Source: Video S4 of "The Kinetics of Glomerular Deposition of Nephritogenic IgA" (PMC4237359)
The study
The authors inject IgA from IgA nephropathy-prone gddY mice, or from healthy Balb/c control mice, into nude mice and follow where it goes, using tissue sections, whole-body fluorescence tomography and live confocal imaging of the kidney.

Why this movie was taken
It is the control real-time recording, paired with a similar one using gddY IgA. An anaesthetised female nude mouse received one injection of purified Balb/c IgA labelled with Alexa Fluor 633 (red). Fluorescein-labelled 500-kDa dextran (green), which is not filtered, was injected first to show the blood vessels and the integrity of their walls. Overlap of red and green looks yellow to orange. Single panel: a glomerulus at the sliced surface of the lower pole of the kidney, by confocal laser microscopy. The caption says about 2 h after injection; the frame interval and total duration are not stated and no clock is printed. Scale bar 20 µm. The identification rests on file order and caption; nothing printed in the frames names the IgA source.

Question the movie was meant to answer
Is labelled control IgA detectable in the glomerulus at this time, and if so where, and does its signal change during the recording?

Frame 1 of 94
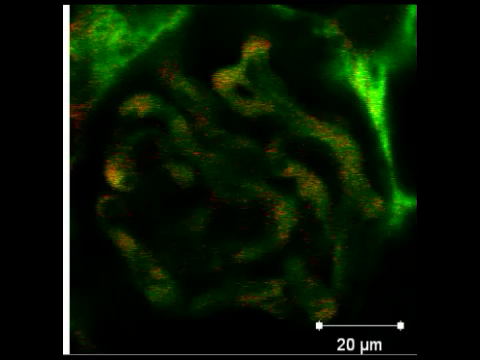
The glomerulus is a tuft of capillaries, here about 70 µm across, that filters plasma into the surrounding Bowman's space. Fenestrated endothelium, basement membrane and podocytes hold back large proteins. Mesangial cells support the loops from within, and no basement membrane separates them from the endothelium, so circulating IgA can reach them; in IgA nephropathy this is where it characteristically deposits. The experiment asks whether IgA from healthy mice stays in the glomerulus or merely passes through.

At this point the tuft is perfused with plasma carrying both markers: curved loops contain 500-kDa dextran, and labelled control IgA is detectable in many of the same segments. Its patchy, streaked signal across the capillary width fits IgA in plasma, broken up by unlabelled blood cells passing during the scan, though low signal adds noise. A few peripheral segments look relatively IgA-rich, and a single frame cannot tell circulating IgA from IgA held at the wall. The dark rim of Bowman's space shows no obvious leak of either marker, so the barrier appears intact. Outside the capsule, dextran is strongest in spaces between tubules, probably peritubular capillaries, perhaps with some leakage into interstitium near the cut surface. The IgA signal that persists in place will be the one to watch.

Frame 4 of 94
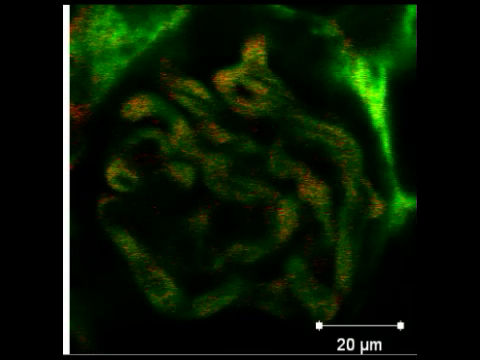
The tuft stays perfused, and the plasma filling its capillaries keeps changing while the loops hold their positions. In the upper tuft, one segment carries an oblique streak of dextran and IgA, loses most of it, then shows two parallel marked bands separated by a dark strip. Along the outer loop on the side away from that segment, the upper stretch loses part of both markers, while the far bend empties and refills and the limb below it gains them. Red cells exclude both markers, so their changing positions probably produce these opposite changes, which a simple drift of focus would not. Because IgA largely rises and falls with dextran, much of its signal is probably circulating rather than bound.

A small peripheral loop now has a marked rim around a dark core, which fits plasma around blood cells; the rim alone is not evidence of wall deposition. One IgA-rich patch in the upper tuft has stayed in place for three frames, too briefly to establish retention. Bowman's space remains dark, with no visible barrier leak.

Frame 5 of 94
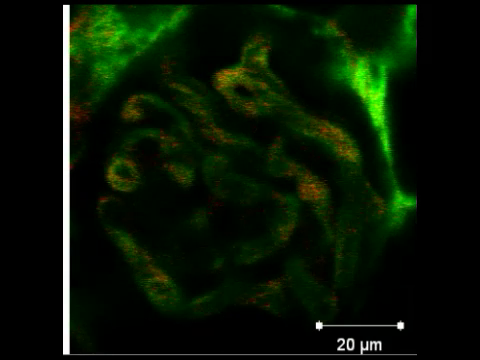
Blood cells and plasma keep redistributing through the tuft, and this time several loops lose marked plasma while others gain it. The outer loop on the far side fills more strongly in its upper part but loses most dextran and IgA further along, and central and lower loops fade in both markers too. That uneven change in fixed loops fits red cells displacing plasma, and argues against uniform focal drift.

The emptied segments are informative: IgA bound along their walls should remain as a rim when plasma is excluded, yet they keep only faint dextran and scattered IgA specks. Sparse binding could still lie below detection. In the upper tuft, the two parallel bands have given way to a streak running into an IgA-rich patch, so that patch may be partly plasma. The small peripheral loop still has a dark core, perhaps a slow or lodged cell, or successive ones. Another IgA-rich segment deeper in the tuft persists, but it carries dextran as well, so retention remains unproven.

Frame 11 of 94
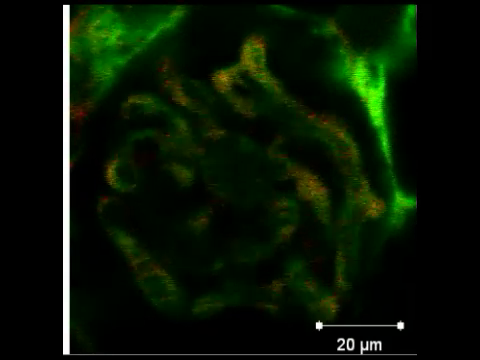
The glomerulus remains perfused, with parcels of plasma and blood cells replacing one another in fixed loops. In the outer loop, dextran and IgA first fill the upper stretch, then shift toward the far bend as that stretch fades; the upper stretch refills and fades again while the bend regains signal. These reversals between successive scans suggest intermittent plasma-rich passages, but sampling is too sparse to infer flow direction or speed.

The small peripheral loop alternates between a ring, a nearly filled profile and a crescent, so a single lodged cell, suggested earlier, is now unlikely; successive passing cells fit better. By contrast, the dark spot in the upper tuft stays put, perhaps unperfused tissue between capillary branches.

The deeper IgA-rich segment stays bright throughout. Its IgA relative to dextran dips and recovers without a trend. That favours a plasma-rich segment over accumulating deposit, without excluding weak binding. Bowman's space still shows no clear leak.

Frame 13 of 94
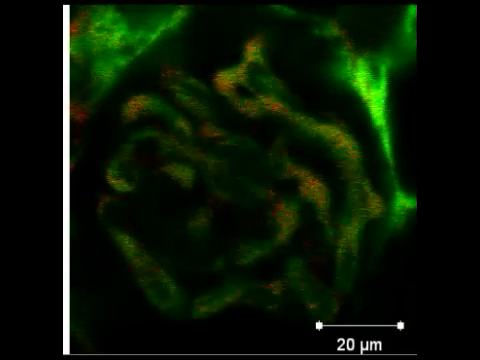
Plasma and blood cells keep sharing the capillary network unevenly, and the branching upper tuft shows this best. The outer limb beside the fixed dark spot first carries dextran and IgA, then loses most of both. The inner limb then brightens, joining the refilled upper stretch of the outer loop. The two limbs look like parallel capillary branches around a tissue gap, with plasma-rich stretches appearing in one and then the other. Red cells dividing unequally at the fork could produce this without any vessel opening or closing.

The IgA-rich specks along the outer loop's outer edge largely disappear as marked plasma brightens nearer its inner side, so they were not a stable wall deposit. Elsewhere, the upper peripheral loop and a deep inner loop gain both markers while the lowest tip of the tuft loses both. IgA therefore still behaves mainly as a plasma tracer. The left arm of the fork and the deeper segment stay IgA-bright, but also carry dextran, leaving weak retention possible.

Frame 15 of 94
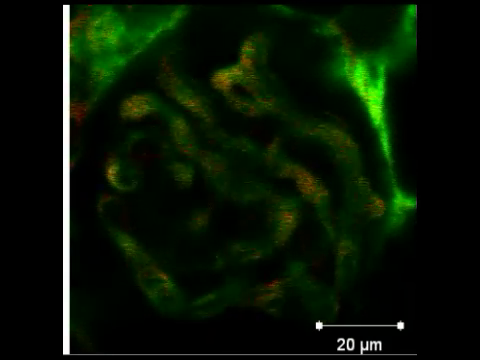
Marked plasma passes through the outer loop unevenly, and this gives another test of whether IgA stays behind. Dextran and IgA first strengthen along the inner limb of the fork and the upper stretch of the loop, while the far bend shrinks to a small spot and the limb beyond it fades. The upper stretch then dims in both markers without leaving an IgA-bright wall, so most of its IgA was probably in plasma displaced by blood cells.

The bend is less clear-cut: a small IgA-rich spot remains as its neighbours empty, then broadens into a rounder patch. Because it carries dextran and changes shape, a pocket of plasma, perhaps a vessel turning through the optical plane, seems likelier than deposit, but it is worth following.

Meanwhile the elongated upper peripheral loop gains both markers, so the tuft is not dimming as a whole. The left arm of the fork and the deeper segment remain IgA-bright alongside dextran, leaving weak retention there unresolved.

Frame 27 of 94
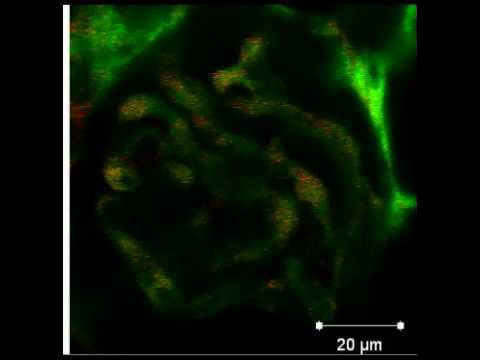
Plasma and blood cells keep exchanging in the outer loop, and the IgA spot at its far bend now looks like part of that traffic. The spot shrinks, broadens across the bend, contracts again, and is almost gone with its dextran by this frame. A fixed deposit should not do that, so the earlier reading of a plasma pocket is strengthened.

The clearest surge fills the stem of the fork, its outer limb and the upper stretch of the loop with both markers at once, then fades. The outer limb is now nearly empty while the inner limb still carries plasma, and no IgA-bright wall is left behind. Along the lower edge of the tuft, a narrow streak of both markers likewise appears briefly and disperses.

A small IgA-rich patch on that lower edge behaves differently. It holds IgA in every scan here, even when the vessel beside it carries little of either marker, and only its outline flickers. It is a better candidate for retained IgA than any other spot so far, although a pocket of plasma that never empties would look similar.

The deeper segment and the fork's left arm fluctuate but keep both markers, without clear IgA build-up. Bowman's space remains dark, so the barrier still appears intact.

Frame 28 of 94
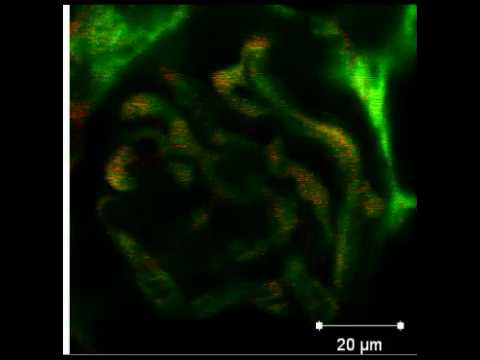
A plasma-rich stretch now occupies much of the outer loop, within a single scan interval. The upper stretch brightens in both dextran and IgA, the nearly empty far bend regains a rounded patch, and the narrow limb below it fills as a thin line. At the fork, the outer limb again carries a streak continuous with the loop, while plasma in the inner limb shrinks to a short segment, so the two branches differ in their share again.

Other vessels change independently: the elongated capillary beside the fork and a deep inner loop dim in both markers, while the small peripheral loop fills from a ring to a broad crescent and the arched loop gains plasma along its inward limb. Opposite changes across the tuft fit uneven passage of blood cells better than a general change in focus or labelling.

The bend's IgA returns with dextran, supporting refilling over deposit. The lower-edge patch keeps its IgA while a second spot appears beneath it, so part of it may be fixed and part passing plasma. The deeper segment remains IgA-bright alongside dextran, without build-up.

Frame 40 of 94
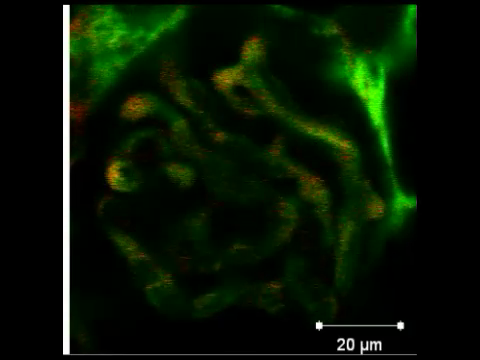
The glomerulus keeps exchanging plasma and blood cells through fixed loops, and control IgA shows no steady build-up. In the dim capillary running inward between the fork and the arched peripheral loop, IgA-rich patches come and go at its outer end and further in, and a thin streak of both markers now runs down its outer part. Such shifting patches fit passing plasma better than wall deposit. Their IgA excess could partly reflect depth, since far-red light crosses tissue better than green.

The outer loop's far bend nearly empties, refills broadly with both markers and now holds a rounded patch. The lower-edge IgA patch, by contrast, stays lit at the same place while the tissue and vessel around it dim, so a small retained pool of IgA remains possible there.

Inside the tuft, the dark gap between the arched loop and the small peripheral loop also carries a faint, stationary IgA-channel signal about 3 µm across with almost no dextran. It does not follow the plasma traffic, so it could be a trace of IgA taken up or bound between capillaries, perhaps in mesangium, or autofluorescence of a cell. A much brighter patch of the same kind stays put outside the tuft, perhaps extraglomerular IgA or tubular autofluorescence. The fork's left arm, the deeper segment and the arched loop's outer end stay IgA-positive with dextran, so weak binding remains possible.

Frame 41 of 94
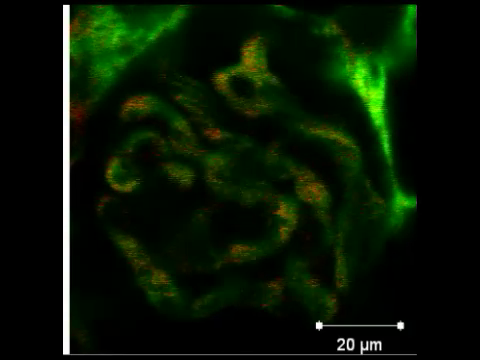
Plasma is now richer in the inner tuft and sparser in the outer loop than one scan earlier. The outer loop's upper stretch loses dextran and IgA where it leaves the fork, keeping only a shorter streak further along, and the far bend nearly empties of both. Meanwhile the inner loop curving around the dark centre brightens in both markers along its side and lower arc, and a dim central segment fills too. The two vessels need not be exchanging the same plasma; each may simply have met a different run of blood cells. IgA rising together with dextran in one scan interval fits arriving plasma, not new deposition.

At the fork, plasma in the stem and arms almost encircles the dark spot, which looks wider than before. The tissue-gap reading still fits, but a blood cell beside the gap or slight focal movement could change its outline.

In the dim inward capillary, the outer end empties while a compact patch further in becomes more IgA-rich, with little dextran. It lies slightly away from its previous position, so passing plasma remains likely, though brief retention is possible. The deeper segment shows no clear build-up.

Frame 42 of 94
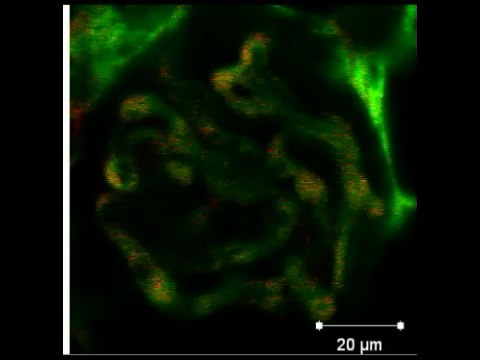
The outer loop is plasma-rich again lower down while the inner tuft empties. The outer loop's upper streak fades, but dextran and IgA now fill its descending stretch broadly as far as the bend. This is probably a new stretch of plasma rather than the earlier one carried onward: so far, how full a vessel is in one scan says nothing about the next, so blood in a loop is replaced within a scan interval.

The inner loop around the dark centre supplies the better test: its side and lower arc lose both markers together, leaving no IgA-bright wall, so the earlier rise was probably plasma rather than deposition. The lower-left limb and the lowest tip of the tuft brighten at the same time, so the tuft is not dimming as a whole.

At the fork, the stem narrows to a marked hook and its outer limb nearly empties, while the left arm brightens. The dark spot shrinks again, so its widening was transient, as a passing cell or slight focal movement would produce.

The compact patch in the inward capillary weakens, arguing against firm retention there. The deeper segment keeps both markers without IgA build-up.

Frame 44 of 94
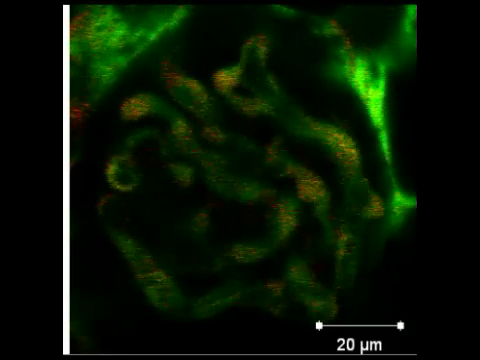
Plasma has been redistributed again, and the dim inward capillary between the fork and the arched loop proves to be open to flow. It gains faint dextran first, then fills along much of its length with both markers around a darker core, as plasma flowing past a blood cell would look. Its earlier IgA-rich patches were therefore probably sparse plasma in a poorly filled vessel. Its outer end still shows more IgA than dextran, so brief retention or a depth effect remains possible there.

In the outer loop, a new plasma-rich stretch builds at the upper curve while the bend is still full. The descending stretch then empties to faint dextran, leaving a rounded patch at the bend and no IgA-bright wall.

The fork's stem fades while its left arm stays bright. The inner loop's side and lower arc refill with both markers, and the lower-left limb's IgA-rich patch disperses, arguing against deposit there. The deeper segment shows no build-up.

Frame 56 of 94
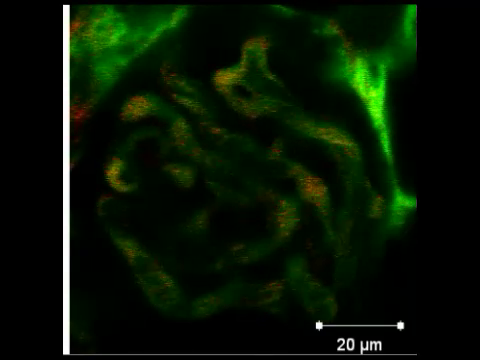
The dim inward capillary between the fork and the arched loop now goes through repeated rounds of filling and emptying, as expected of a perfused vessel carrying irregular trains of blood cells. Its dextran and IgA almost vanish, partly return, thin to a line, fill the lumen, nearly vanish again, and now form narrow streaks separated by dark strips. The IgA-rich outer end fades to sparse specks each time the vessel empties, so the retention left open earlier now looks unlikely there.

Elsewhere, the outer loop's bend nearly loses both markers before regaining a small patch, and the central segment fills and empties, again without a persistent IgA-bright wall. The arched loop's outer end briefly hollows, right after frame 44, losing most of its IgA with its dextran and keeping only a small marked patch at its tip, then refills within a scan. Its usual brightness therefore comes mainly from plasma. The fork's left arm stays bright in both markers; lasting dextran suggests it is reliably plasma-filled, perhaps turning through the optical plane, though weak binding could be hidden. The deeper segment varies without IgA build-up, and Bowman's space shows no clear leak.

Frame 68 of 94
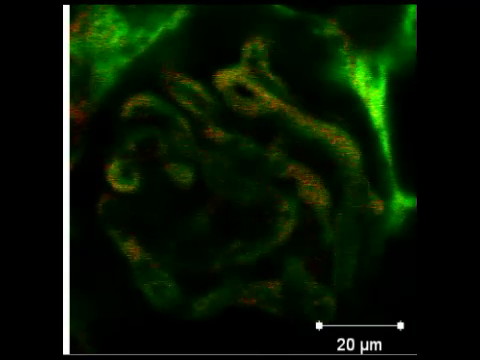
Blood cells again appear to displace plasma in the arched loop's outer end, giving another test for weak IgA binding. Its broad patch thins to an arc along the outer margin several times in this interval and once more now, with IgA and dextran lost together from the inner part. Because the arc still carries dextran, it is probably a plasma layer beside a blood cell, although binding along the outer margin remains possible.

The inward capillary fills with both markers, nearly empties, and now carries two plasma bands around a dark core. Further in, a compact IgA-rich patch with little dextran is absent early, then recurs near the same place and strengthens. This could be brief retention or sparse plasma at a bend.

The outer loop fills through its bend, fades, then refills from the fork. The deeper segment shows no IgA build-up, and Bowman's space no clear leak.

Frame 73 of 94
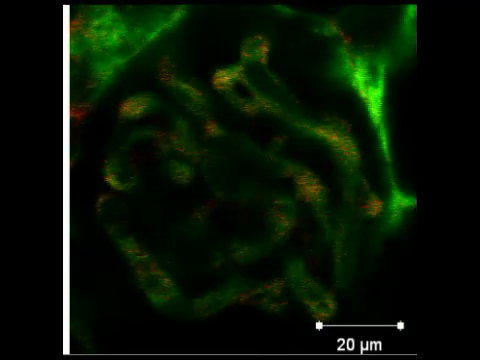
Blood cells and plasma now displace each other in two IgA-bright segments, and neither shows firm retention. The fork's left arm, which had stayed bright until now, thins to a crescent around a widened dark spot, then thickens again by this frame. IgA and dextran leave its inner part together, as a blood cell pressing plasma against the outer wall would cause, although slight focal movement could contribute. The arched loop's outer end does the reverse: its thin arc refills into a rounded patch carrying both markers, so the arc was probably displaced plasma. Binding along either outer margin remains untested.

The compact IgA-rich patch in the inward capillary largely disperses as a fainter streak of both markers appears beyond it, then re-forms, now with some dextran. Recurrence at one site suggests a bend or junction that repeatedly holds plasma more than a fixed deposit, though brief retention is possible. The outer loop's bend also nearly empties and refills with both markers. The deeper segment shortens without IgA build-up.

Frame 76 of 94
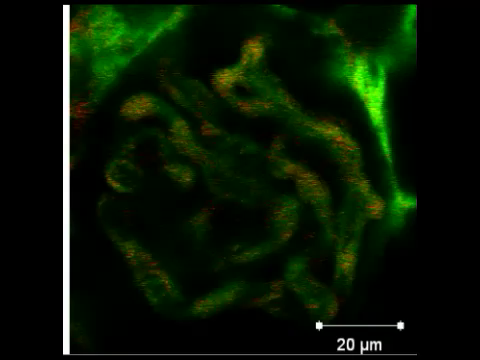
A long plasma-rich stretch now runs through almost the whole outer loop, just after that vessel had largely emptied. The upper curve dims and the far bend loses nearly all its dextran and IgA; one scan later both markers extend from the fork through the descending stretch and bend into the limb below. The emptied bend kept no IgA-bright wall, so its restored signal is again best read as arriving plasma. The fork's stem thins to a streak along one side and then refills, as passing blood cells would cause.

The arched loop also fills inward, its outer end now joining a marked stretch further along. The deeper segment lengthens without IgA build-up.

The compact patch in the inward capillary is less easily dismissed: it stays IgA-rich while the vessel's outer part nearly empties, then spreads slightly. Brief retention there remains possible, although plasma held at a bend or junction would look similar.

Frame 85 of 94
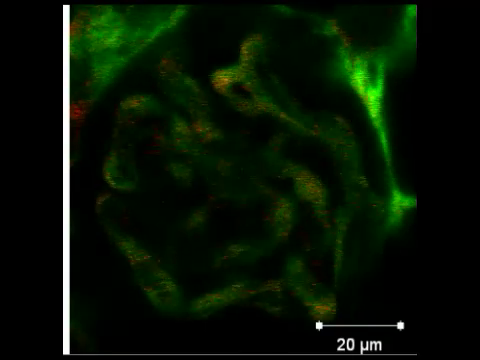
Plasma keeps moving through the outer loop in separate stretches, but by this frame a small shift of the tuft relative to the optical plane probably contributes too. Dextran and IgA first fill the loop through its bend. The bend then nearly empties while the upper curve stays marked, and later regains a rounded IgA-rich patch. Now both markers drop along most of the loop, leaving a thin streak from the fork's inner limb and no clear IgA-bright wall.

At the same time the small peripheral loop opens from a ring into a taller profile reaching toward the arched loop's outer end, while the arched loop's inward limb fades. Blood cells alone would not easily redraw these outlines, so the final dimming is weaker evidence against binding than the earlier emptying.

The compact patch in the inward capillary fades almost completely before returning with dextran, making firm retention there less likely. The deeper segment stays marked, without IgA build-up, and Bowman's space remains dark.

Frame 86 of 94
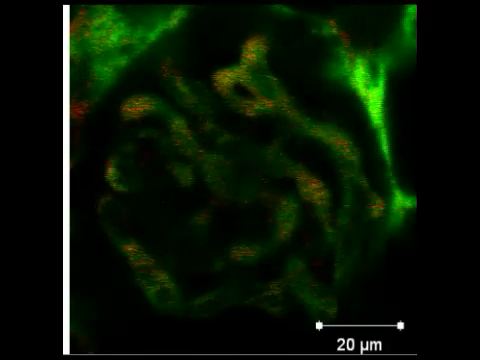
Plasma returns to the outer loop, and the tuft largely regains its earlier outlines, which supports a brief shift relative to the optical plane in the previous frame. The small peripheral loop goes back from a tall ring to a crescent, while the arched loop's outer end broadens and its inward limb reappears. The recovery of dextran and IgA in these places is therefore probably part refocusing, part arriving plasma.

Tissue shift alone would not readily explain the uneven pattern elsewhere. The outer loop's upper curve and far bend brighten in both markers and the fork's stem fills, yet the limb below the bend, the tuft's lower edge and its lowest tip lose both. At the fork, the inner limb carries IgA-rich plasma while the outer limb holds mostly faint dextran.

The inward capillary thins to a streak and its compact IgA-rich patch nearly disappears, again arguing against firm retention, though the shift weakens that test. The deeper segment keeps both markers without clear build-up, and Bowman's space stays dark.

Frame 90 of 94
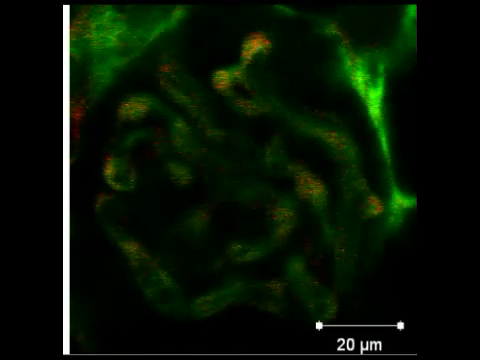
A plasma-rich stretch occupies the outer loop and is then replaced by a blood-cell-rich one. Dextran and IgA first join the fork's inner limb to the upper curve, and in a later scan fill the descending limb. The upper part next dims while parallel streaks remain lower down, and now most of the loop is faint. This order does not reveal flow direction: across the recording, the filling of one stretch does not predict its neighbour in the next scan, so each scan probably catches fresh blood.

At its fullest, plasma runs straight down past the far bend, which holds only a small patch and becomes rounder and IgA-rich as the limb empties. I earlier treated the bend as part of one continuous path; it is more likely a side branch or an overlapping vessel.

Both markers leave the upper curve together, without an IgA-bright wall. The fork's stem thins to an IgA-rich crescent and its left arm to a round patch, both still carrying dextran, as displaced plasma would. The small peripheral loop again becomes a tall ring, so a slight focal shift may contribute. The deeper segment shows no IgA build-up.

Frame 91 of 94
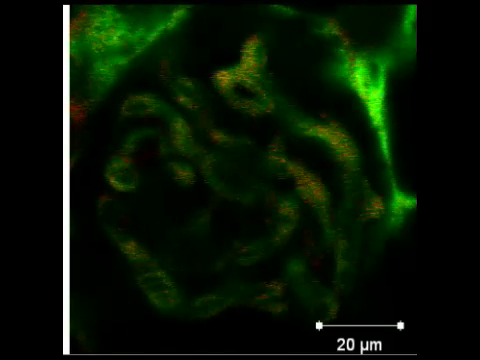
Plasma refills the fork and the outer loop's upper curve while blood cells empty other parts of the tuft. The fork's IgA-rich crescent becomes a filled column with a more even mix of IgA and dextran, and its limbs now almost encircle the dark spot. IgA bound at the crescent's margin should have stayed in place, so displaced plasma is the better reading.

The upper curve brightens in both markers, but the stretch joining it to the fork carries mainly faint dextran, so this may be a separate parcel. The bend's IgA-rich patch weakens into streaks.

The arched loop's outer end hollows to a thin rim while its inward limb brightens, and the inner loop's lower arc loses both markers. In the lower-left limb, dark bars cross the lumen, probably successive blood cells. The small peripheral loop shortens to a round ring, so slight focal movement may contribute. The deeper segment stretches inward with both markers, without IgA build-up.

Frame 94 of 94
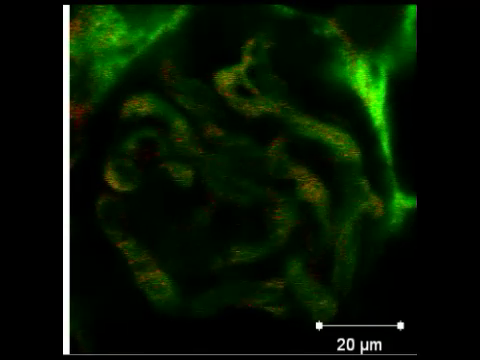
Plasma now runs continuously from the fork's inner limb into the outer loop's upper curve. The faint join seen previously fills with dextran and IgA, confirming one vessel path, though not a single parcel. The marked stretch ends abruptly beyond the curve, where mainly faint dextran remains, probably behind a blood-cell-rich stretch. The fork's stem thins, refills brightly, then shrinks to a streak as its outer limb loses both markers without leaving an IgA-bright wall. In the lower-left limb, marked bands alternate with dark bars that change position, fitting passing cells.

The arched loop's hollowed outer end refills with both markers. The inward capillary's compact IgA-rich patch fades with its dextran and returns near the same place, more like refilling than retention.

As the recording ends, control IgA is detectable in the glomerulus, mainly as circulating plasma, and it has not accumulated anywhere. Two small sites do not follow the plasma: the patch on the tuft's lower edge is still IgA-positive, and the faint dextran-poor signal between the arched loop and the small peripheral loop is still in place. These could be traces of retained IgA, or trapped plasma in the first and autofluorescence in the second. Weak binding in segments that stay plasma-filled, such as the deeper one, also cannot be excluded. Bowman's space remains dark, with no visible barrier leak.

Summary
The glomerulus filters plasma through capillaries whose walls hold back very large molecules. Dextran marked the plasma, and labelled control IgA could be compared with it. About 2 h after injection, IgA was already present in frame 1; with no clock, only frame numbers can be given. Throughout frames 1–94, plasma and unlabelled blood cells, probably mostly red cells, replaced one another in fixed loops. The outer loop repeatedly filled and emptied: it was broadly filled in its descending stretch at frame 42, along most of its length at frame 76, and only through its upper curve at frame 94. How full a segment was in one frame did not predict the next, so blood was renewed within a frame interval and neither flow direction nor single plasma parcels can be followed. IgA mostly rose and fell with dextran, leaving no clear IgA-bright wall. A brief shift of the tuft affected frame 85, and perhaps frame 90. Bowman's space stayed dark, with no visible leak.

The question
Control IgA is detectable in the glomerulus, mainly within capillary lumens alongside dextran. Its signal fluctuates locally but does not accumulate: averaged over the tuft, IgA falls by about 14% from start to end while dextran stays level, which could be plasma clearance, dye bleaching or slow focal change. The best evidence for plasma is paired loss and return of both markers: the outer loop in frames 41–44 and 76, the inner loop in frames 41–42, the arched loop in frames 44–46 and the fork in frames 90–94. Where vessels empty, IgA disappears before dextran, the opposite of a bound layer, although the faintest IgA may be lost to the display cut-off.

Two small sites inside the tuft are exceptions. A patch about 2–3 µm across on the lower edge is IgA-positive in all 94 frames and hardly follows dextran. A fainter signal, about 3 µm across, lies between the arched loop and the small peripheral loop with almost no dextran. Neither grows. They could be traces of retained control IgA, trapped plasma or autofluorescence. The paired gddY recording also contains fixed IgA-channel areas that ignore dextran, and they are more extensive there, but display settings are unknown, so amounts cannot be compared. The deeper segment always carried both markers, so weak binding could be hidden there.

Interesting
First, the fixed lower-edge patch and the dextran-poor gap suggest that a little control IgA may stay in the tuft. Mesangial cells touch the endothelium directly (PMC8825785), so some uptake is plausible. Confidence is low to moderate; uninjected controls, a size-matched inert protein with the same dye, and later imaging after plasma IgA falls would test it.

Second, a compact IgA-rich patch recurs near one site in the inward capillary (frames 38, 41, 76 and 94). It falls almost to nothing whenever dextran there is low, as in frames 39, 79 and 89, so a bend or junction refilling with plasma is likelier than retention. Z-stacks and fast line scans would separate these. The fork's two limbs also differ in plasma content in some frames, but they do not alternate systematically; unequal division of red cells could cause this without vessel constriction.

Third, dextran beside the capsule stays bright and nearly fixed in shape, unlike the flickering tuft, while an IgA-channel patch elsewhere outside the tuft persists with little dextran. The first could be interstitial leakage or slowed flow near the cut surface; the second, tubular autofluorescence or IgA uptake. All are uncertain. Endothelial labelling and photobleaching recovery would help.

